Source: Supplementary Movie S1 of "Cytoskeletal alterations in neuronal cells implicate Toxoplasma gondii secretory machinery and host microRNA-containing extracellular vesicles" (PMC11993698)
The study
The authors add freshly egressed T. gondii tachyzoites (the fast-replicating, obligate intracellular stage of the parasite) to cultured SH-SY5Y cells, a human neuroblastoma-derived line used as a neuronal model, and to primary mouse cortical neurons, and examine cell morphology.

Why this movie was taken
It follows live SH-SY5Y cells over time with and without parasites. Four panels: the upper two are labelled unchallenged, the lower two T. gondii challenged. The left and right panels of each row appear to be separate fields; the paper does not say how they differ. Cells are seen in greyscale transmitted light; green is GFP expressed by the tachyzoites (line RH-LDM, type I), so the host cells carry no fluorescent marker. About 7 parasites were added per cell, a relatively high dose chosen so that invasion and infected cells could be seen within one field. Filmed from 1 h to 6 h after challenge, one image every 3 min; no clock is printed. Scale bars 20 µm.

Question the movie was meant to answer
Does the shape of SH-SY5Y cells differ over time between cultures with and without T. gondii, and if so, how and when?

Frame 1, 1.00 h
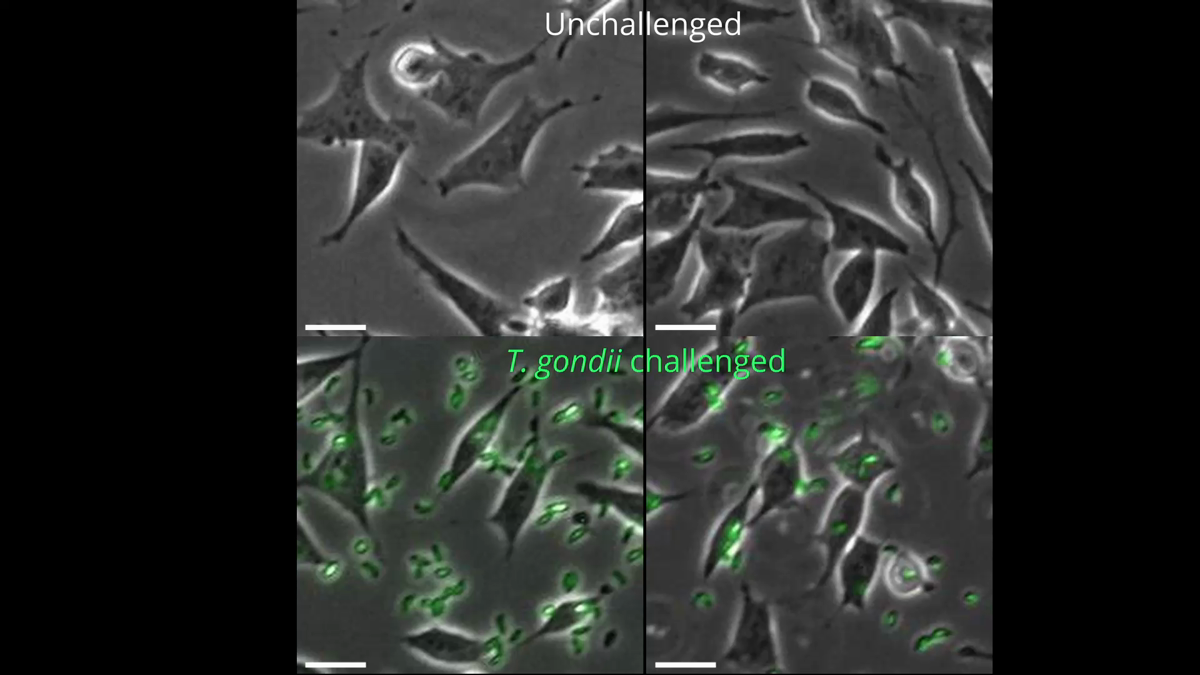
SH-SY5Y cells are adherent, neuron-like tumour cells. Their shape reflects a balance between actomyosin contraction, adhesion to the dish, and the microtubules and actin that support their processes. Tachyzoites are known to glide on their own actin-myosin motor, attach with microneme adhesins, and inject rhoptry proteins as they push into a host within seconds to a minute, sealing themselves in a parasitophorous vacuole. They can also inject cells they never enter. Type I parasites typically divide about every 6–8 hours, so this 1–6 h window should mostly test entry and early host manipulation, rather than bursting by a large brood.

At 1 h, the unchallenged cells are mostly well attached, from broad and polygonal to spindle-shaped with tapering processes, and a bright-haloed round cell shows that some round up without parasites. In the challenged cultures, GFP-expressing tachyzoites lie free on the dish, singly or in clusters, while others touch cell edges or overlap cell bodies. Some are probably already inside, but this view cannot separate internal parasites from those lying on top. Most challenged hosts still keep processes; many look slender, and one near parasites is round. Without a pre-challenge image, and with fields differing in density, that slenderness cannot yet be attributed to the parasite.

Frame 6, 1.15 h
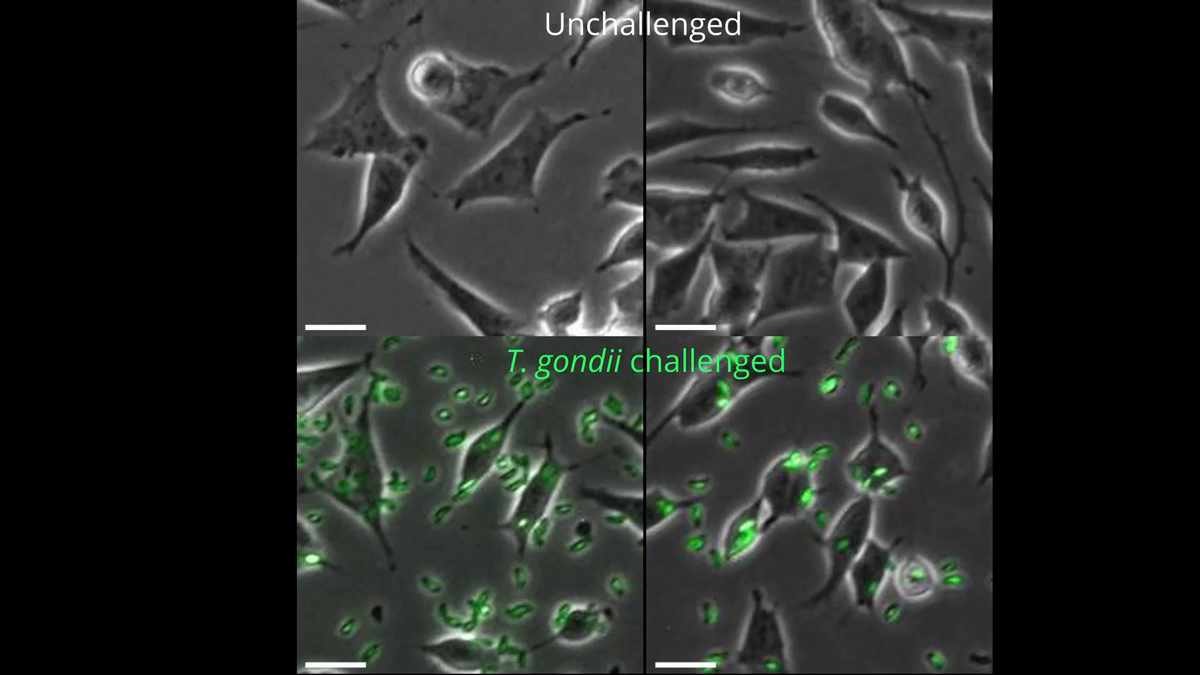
A few challenged SH-SY5Y cells pull in their shape within minutes. In the left challenged field, a spindle-shaped cell touched by several tachyzoites draws its body into a compact, bright-edged form, leaving only a thin process behind. In the right field, a slender cell carrying a strong GFP patch becomes shorter and broader. This speed fits actomyosin contraction with partial loss of adhesion better than slow remodelling through new gene expression. Contact, injected proteins or invasion could trigger it, but spontaneous contraction or pre-mitotic rounding remains possible.

Most other challenged cells keep their processes, so the response is uneven. Unchallenged cells hold their outlines over the same interval, and their one round cell stays round.

Many free tachyzoites change position relative to the hosts and each other, probably by gliding, though currents could carry loose ones. The GFP patch stays with its host as the cell shortens, consistent with internal or firmly attached parasites, but no entry can be resolved.

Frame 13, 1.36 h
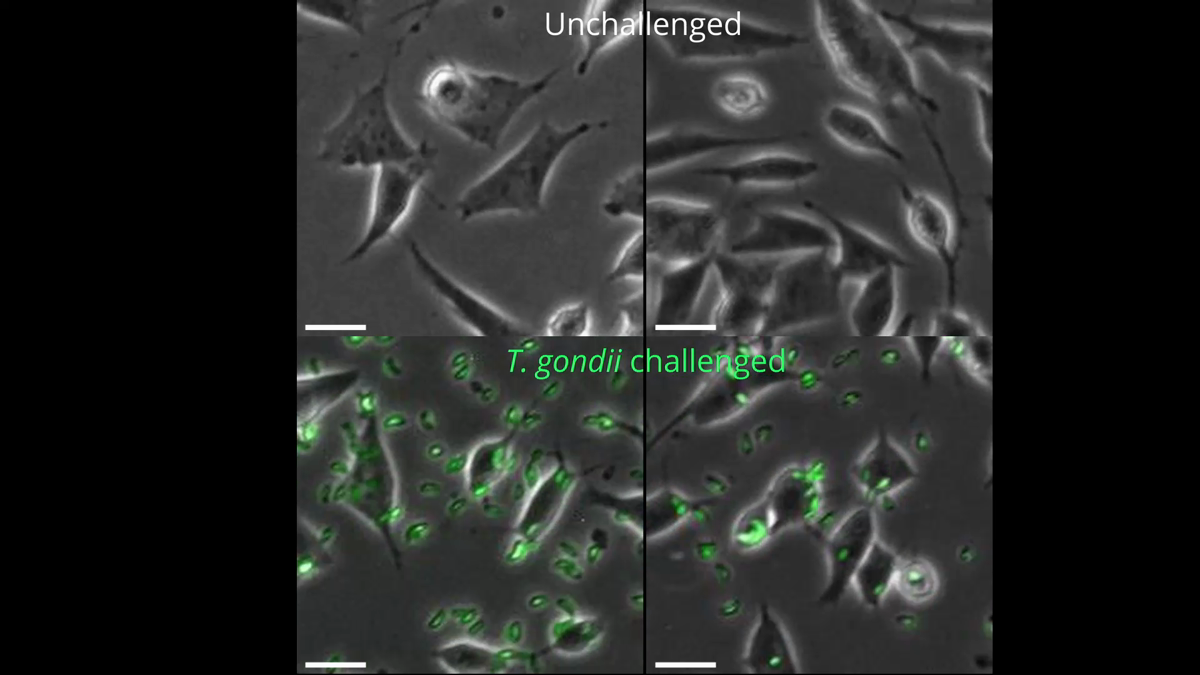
Contraction spreads to more challenged SH-SY5Y cells. In the left field, a spindle-shaped host flanked and overlapped by tachyzoites withdraws its lower process first, then draws its body into a compact oval with only a faint upper process. In the right field, the GFP-rich host finishes rounding, its signal now a crescent inside the outline, which favours internal parasites without proving it. The host contracted earlier in the left field stays compact, so this is no brief twitch.

Retraction from one end suggests local loss of adhesion while cortical actomyosin keeps pulling. Parasite contact or injected proteins could shift that balance, probably through host calcium or Rho signalling, though neither is measured here. Contact alone does not predict the response: a neighbouring host with tachyzoites along its sides and end remains elongated.

Most unchallenged cells keep their outlines, but a small one in the right field loses its short tail and becomes rounder, so some rounding is parasite-independent.

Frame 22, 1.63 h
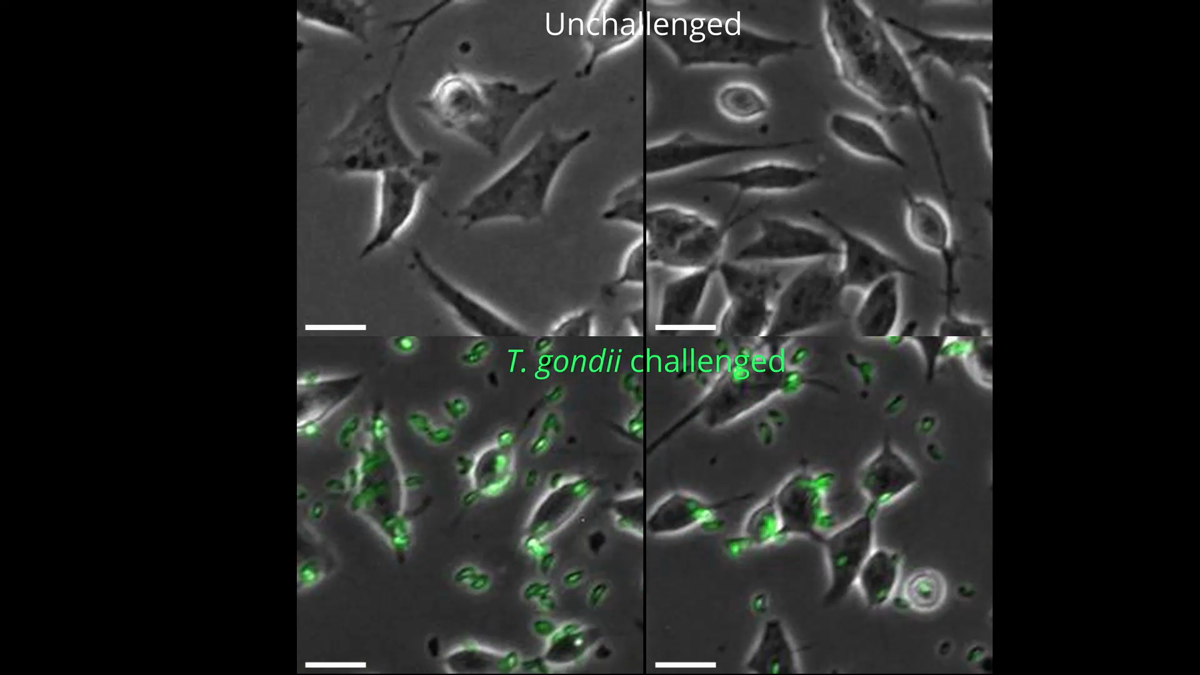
Parasite-exposed SH-SY5Y cells keep contracting, but the first one to contract already recovers. In the left challenged field, the large host covered with tachyzoites shortens its lower process and narrows slightly, bringing parasites closer to that end. The neighbouring compact host becomes rounder, and separate GFP signals around its body gather into a nearly continuous crescent. The cortex is probably pulling inward as adhesions let go, crowding internal or tightly attached parasites against one side.

The lower host that contracted by 1.15 h instead regrows a pointed end within about half an hour, with tachyzoites still clinging to it. Its contraction was therefore reversible, which argues against damage to the cell. The elongated host still resists, despite tachyzoites at both ends, so exposure gives no uniform timetable. In the right field, the GFP-rich host gets smaller against its larger neighbour and its broad crescent shrinks, which weakens my earlier case for stable internal parasites: some may have been surface-bound, or the host may have turned.

Unchallenged cells also remodel: one polygonal cell retracts a fine tip, and a small spindle in the right field begins to draw in its upper tip. Most stay spread, so the difference is so far in how often cells contract, not whether they can.

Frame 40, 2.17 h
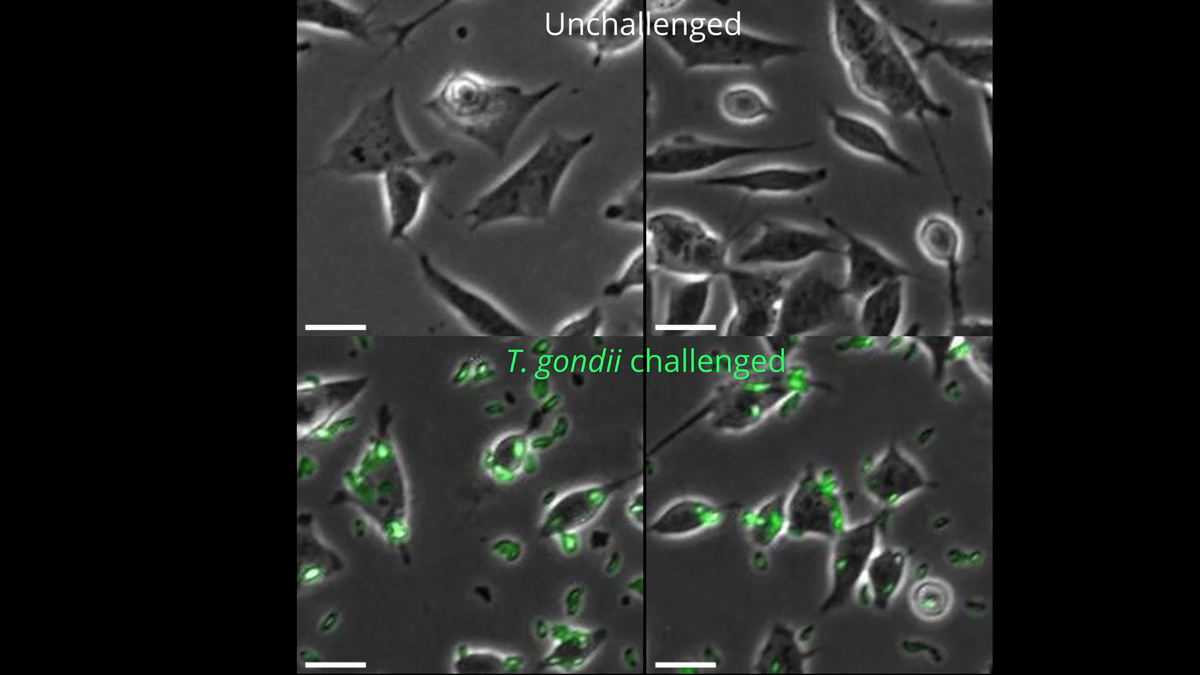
Rounding and process loss now proceed together in several challenged SH-SY5Y cells, but not in one fixed sequence. In the left field, the large parasite-covered host draws its cytoplasm into a shorter body, leaving thin stubs at both ends, as if the cortex contracts faster than the tip adhesions let go. The compact host rounds further. Its elongated neighbour still resists: its lower end tapers while its upper process reaches farther out, with GFP signals near both ends, probably internal or firmly held parasites.

In the right field, the broad upper host condenses around GFP spots. The GFP-rich host stays small and compact, a wedge with its crescent pressed toward the larger host beside it and a parasite at its outer tip. That larger neighbour, lined by tachyzoites along its far flank, is the one with angular corners. Two touching hosts thus hold opposite shapes, so the response is set cell by cell, perhaps by whether parasites are inside or only attached, which this view cannot tell.

Fewer GFP-bearing tachyzoites lie free in the left field, while more gather over the lower host that re-extended; attachment, entry or drift could contribute. The unchallenged spindle completes its rounding, but other cells keep or lengthen their tips.

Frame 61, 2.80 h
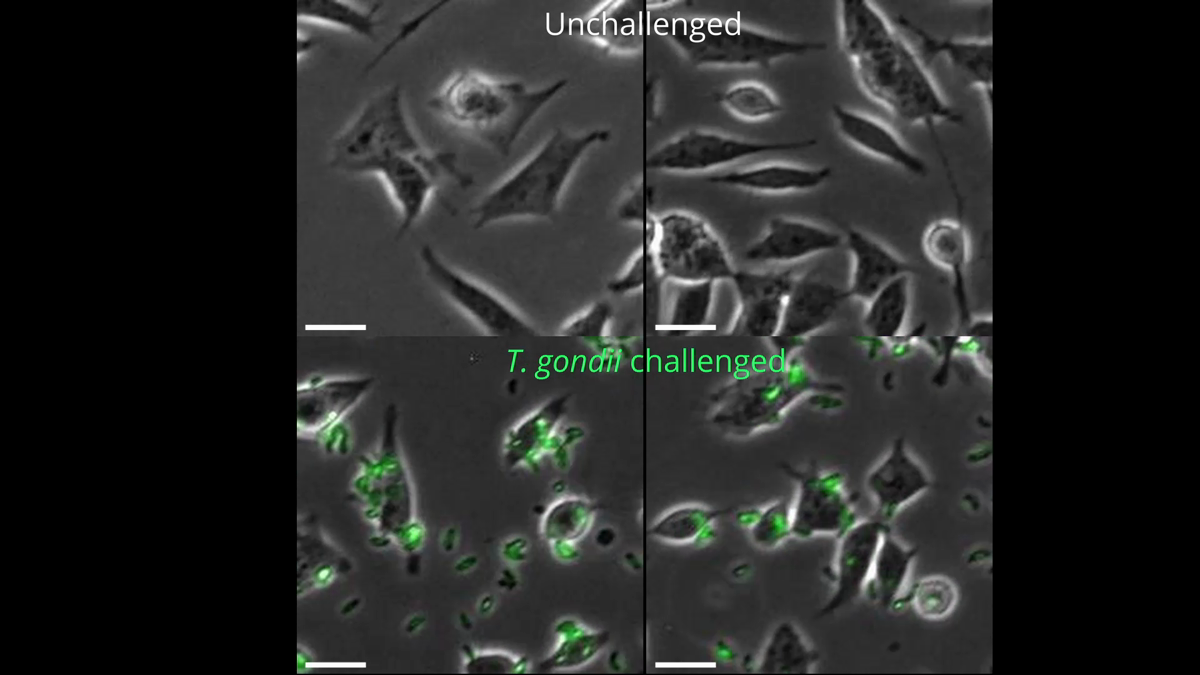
The resistant elongated SH-SY5Y host in the left challenged field finally gives way, while its compact neighbour re-spreads. The elongated host shortens into an oval and, over about 25 minutes, becomes a bright-rimmed sphere with only a trace of its upper process, so exposure can precede contraction by well over an hour. One GFP signal stays within its outline; another sits at the edge, probably on a firmly attached parasite or one in a bulge.

The compact host lengthens and becomes angular despite tachyzoites along its flank. It had stayed contracted for about an hour, so even prolonged rounding can reverse. That argues against death and for a shifting balance between cortical tension and adhesion.

The large parasite-covered host loses a side projection and narrows, yet its upper process lengthens. In the right field, the upper host withdraws its long process, while the angular host begins to send out a thin process from its upper corner and the GFP-rich host beside it stays compact.

Unchallenged cells mostly hold shape, and one round cell regrows pointed tips, so re-spreading is not parasite-specific either.

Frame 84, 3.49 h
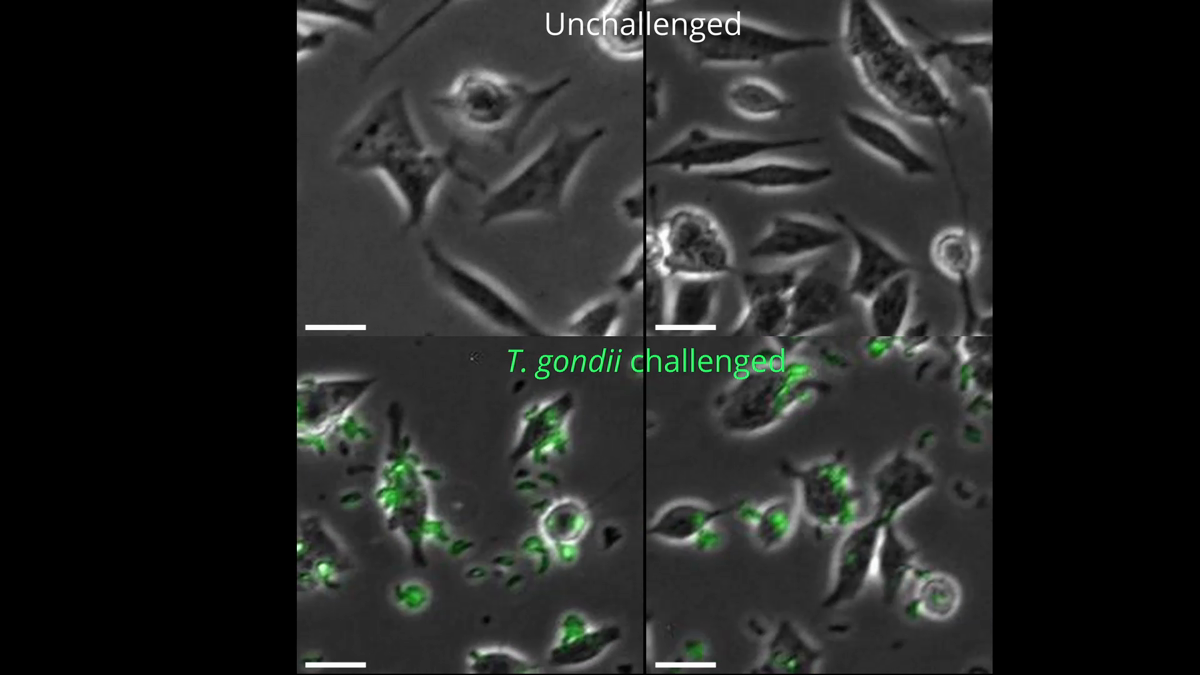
Challenged SH-SY5Y hosts keep losing area, though some change shape without simply rounding up. In the left field, the large parasite-covered host narrows around its tachyzoites and shortens its upper process, yet keeps a stub at each end, so its tips probably still hold while the cortex pulls inward. The re-spread host becomes a slim, two-pointed spindle, and the lower host that contracted first is now also a slender spindle, with its tachyzoite clump off to one side. Their neighbour stays spherical for about 40 minutes without dividing, making a pre-mitotic explanation less attractive but not excluding it. One GFP signal stays inside its outline, consistent with an internal parasite, while free tachyzoites gather nearby, so parasites still accumulate around a host that has already rounded.

In the right field, the GFP-rich host stays a compact oval, while the angular host beside it softens its lower corners and thickens its upper process. A diamond-shaped host with little GFP seems to lean toward its neighbours and blunt its tip; this field has lost some focus, so small corner changes there are uncertain.

Most unchallenged cells hold their outlines, although a broad granular one draws in.

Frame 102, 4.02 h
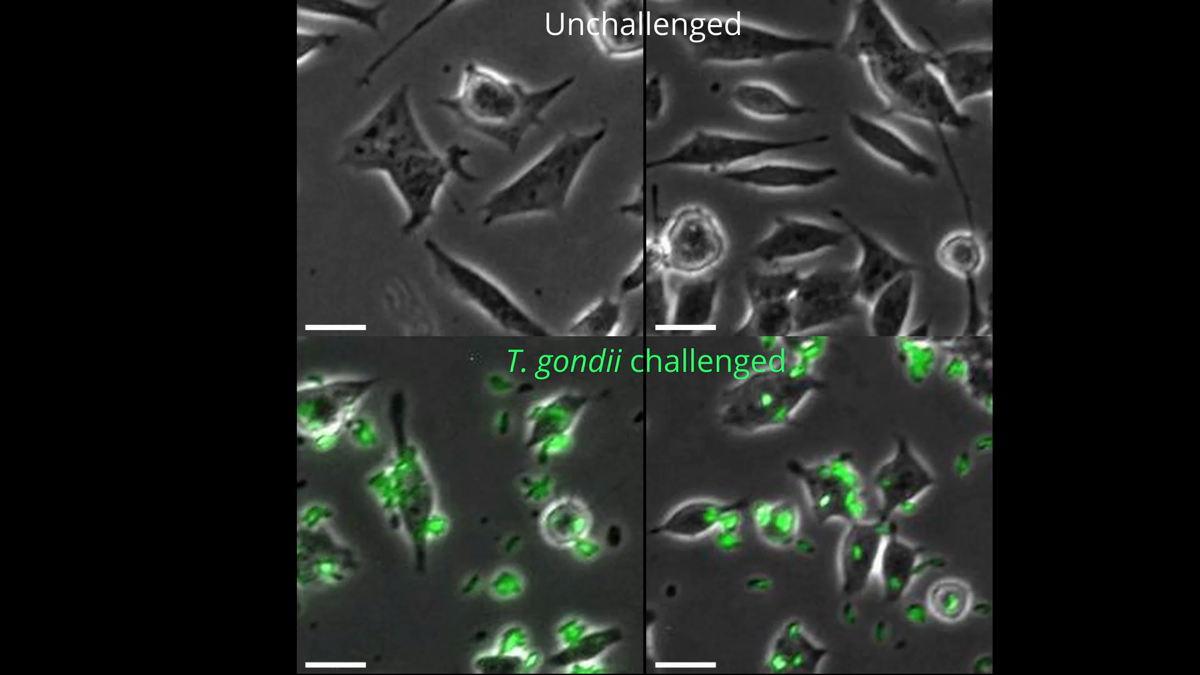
Challenged SH-SY5Y hosts now diverge: some extend processes while others become fully round. In the left field, the large parasite-covered host extends both end processes as its body stays narrow and tachyzoites bunch on one flank. This corrects my emphasis on its steady loss of processes. The slim spindle draws in its lower end, and the spherical host stays round without dividing.

In the right field, the GFP-rich host, compact since 1.36 h, is now a small bright-rimmed sphere filled by several bright GFP bodies, with another at its edge. This is the best case so far for a host holding internal parasites, though some may lie on top. The angular host beside it keeps a long upper process, and a lower neighbour pulls in its long tail and becomes stubby. Compact GFP spots also lie within several other outlines.

Sharper edges and brighter GFP appear together in one step near 3.8 h, in the unchallenged fields as well for the edges, so refocusing explains most of the brightening and the apparent return of corners. It is not evidence of replication.

A broad granular unchallenged cell completes rounding; most others hold shape.

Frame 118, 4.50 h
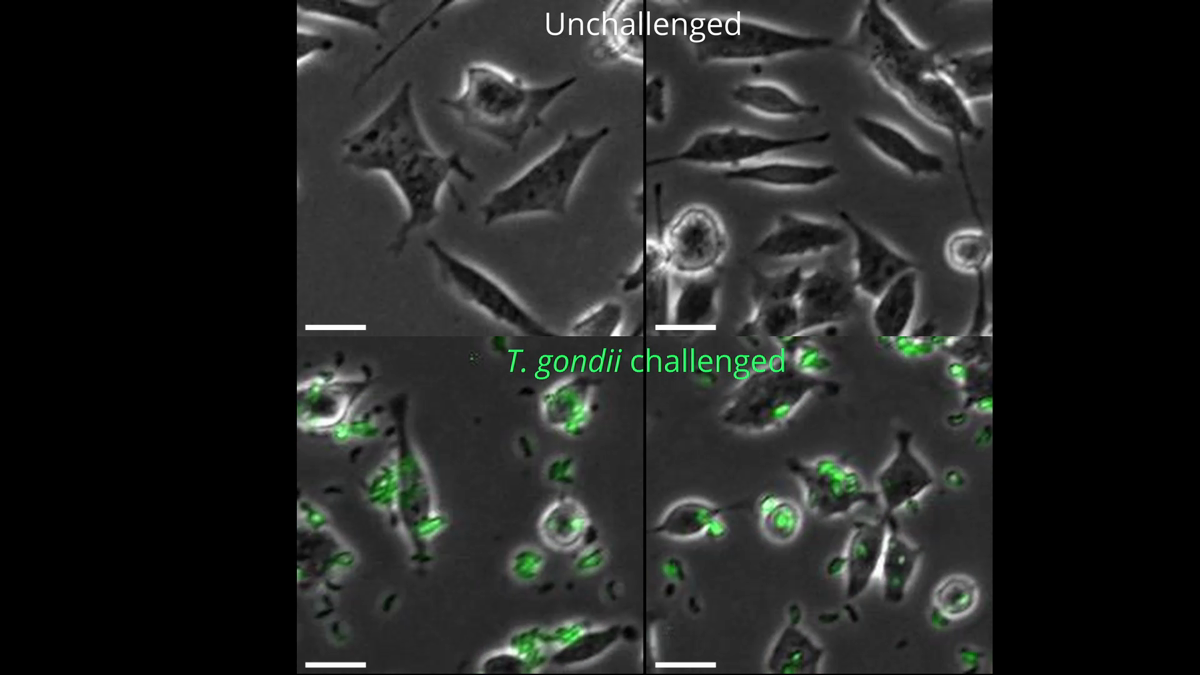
Tension wins again in one challenged SH-SY5Y host while others keep their processes. In the left field, the re-spread spindle draws in its tips and rounds up within about 15 minutes, with GFP-expressing tachyzoites crowded over its body. This second contraction suggests a cell that keeps toggling between adhesion and cortical pull, probably with the parasite load tipping the balance. The neighbouring sphere still neither divides nor re-spreads, and the large parasite-covered host stays elongated.

In the right field, the diamond-shaped host lengthens its upper process. Tachyzoites also come away from hosts: one leaves the cluster beside the oval host, and the signal I called firmly attached or in a bulge at the sphere's edge now sits apart from it, so its attachment was not lasting. The GFP falls nearly everywhere together, supporting an imaging effect rather than replication at 4.02 h.

Unchallenged cells mostly keep their outlines; one polygonal cell extends its tips, and a round one flattens.

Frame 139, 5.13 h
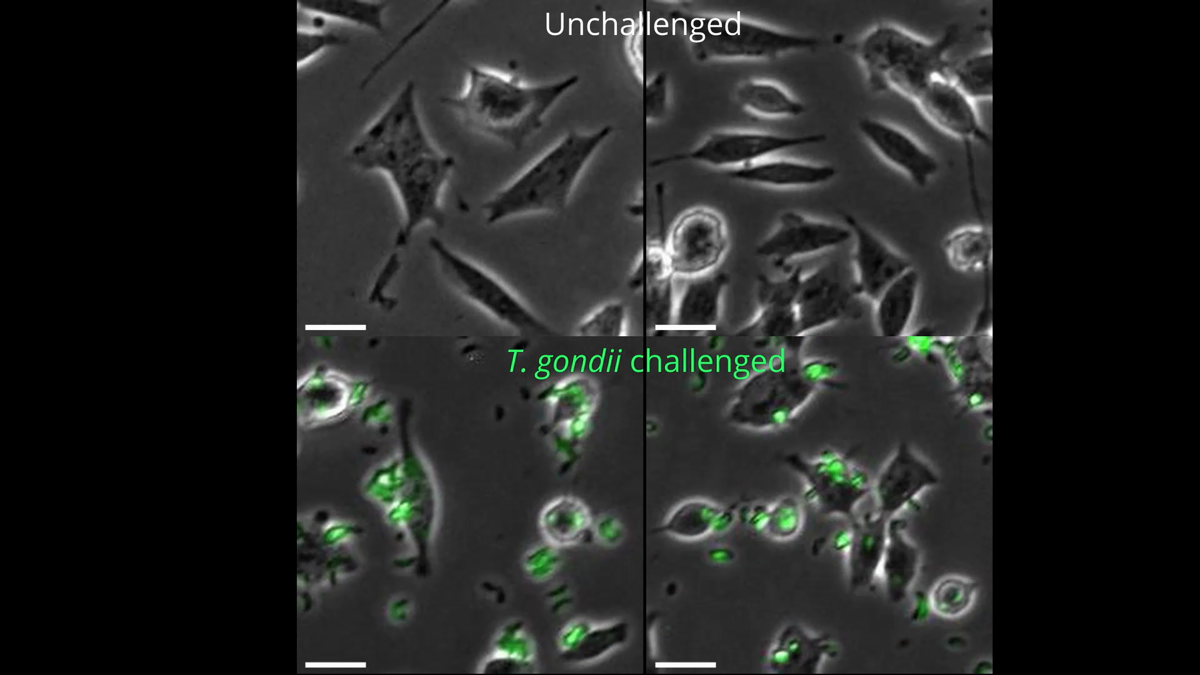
Contraction now reaches more challenged SH-SY5Y hosts. In the left field, a host at the edge withdraws its remaining process and rounds up, while one near the bottom shortens as the tachyzoite clusters beside it come apart. In the right field, the large upper host pulls in its side process, and the diamond-shaped host reverses, shortening the upper process it had just lengthened. The GFP-rich sphere stays round.

The large parasite-covered host instead stays elongated, even as one tachyzoite clump moves from its lower flank across the body to the opposite side within about 30 minutes. The clump began projecting beyond a host that did not visibly turn, so it was probably surface-bound; overlap here is weak evidence of infection. A loose group of tachyzoites also disappears from the gap as a parasite tail forms beneath the re-rounded host, consistent with gliding or drifting parasites being caught.

Unchallenged cells contract too: a broad cell in the right field loses its upper tip while its lower end becomes a distinct oval body, and a small spindle shortens. The broad cell never rounded first, so two overlapping cells drawing apart is likelier than division. A polygonal cell in the other field withdraws a side projection.

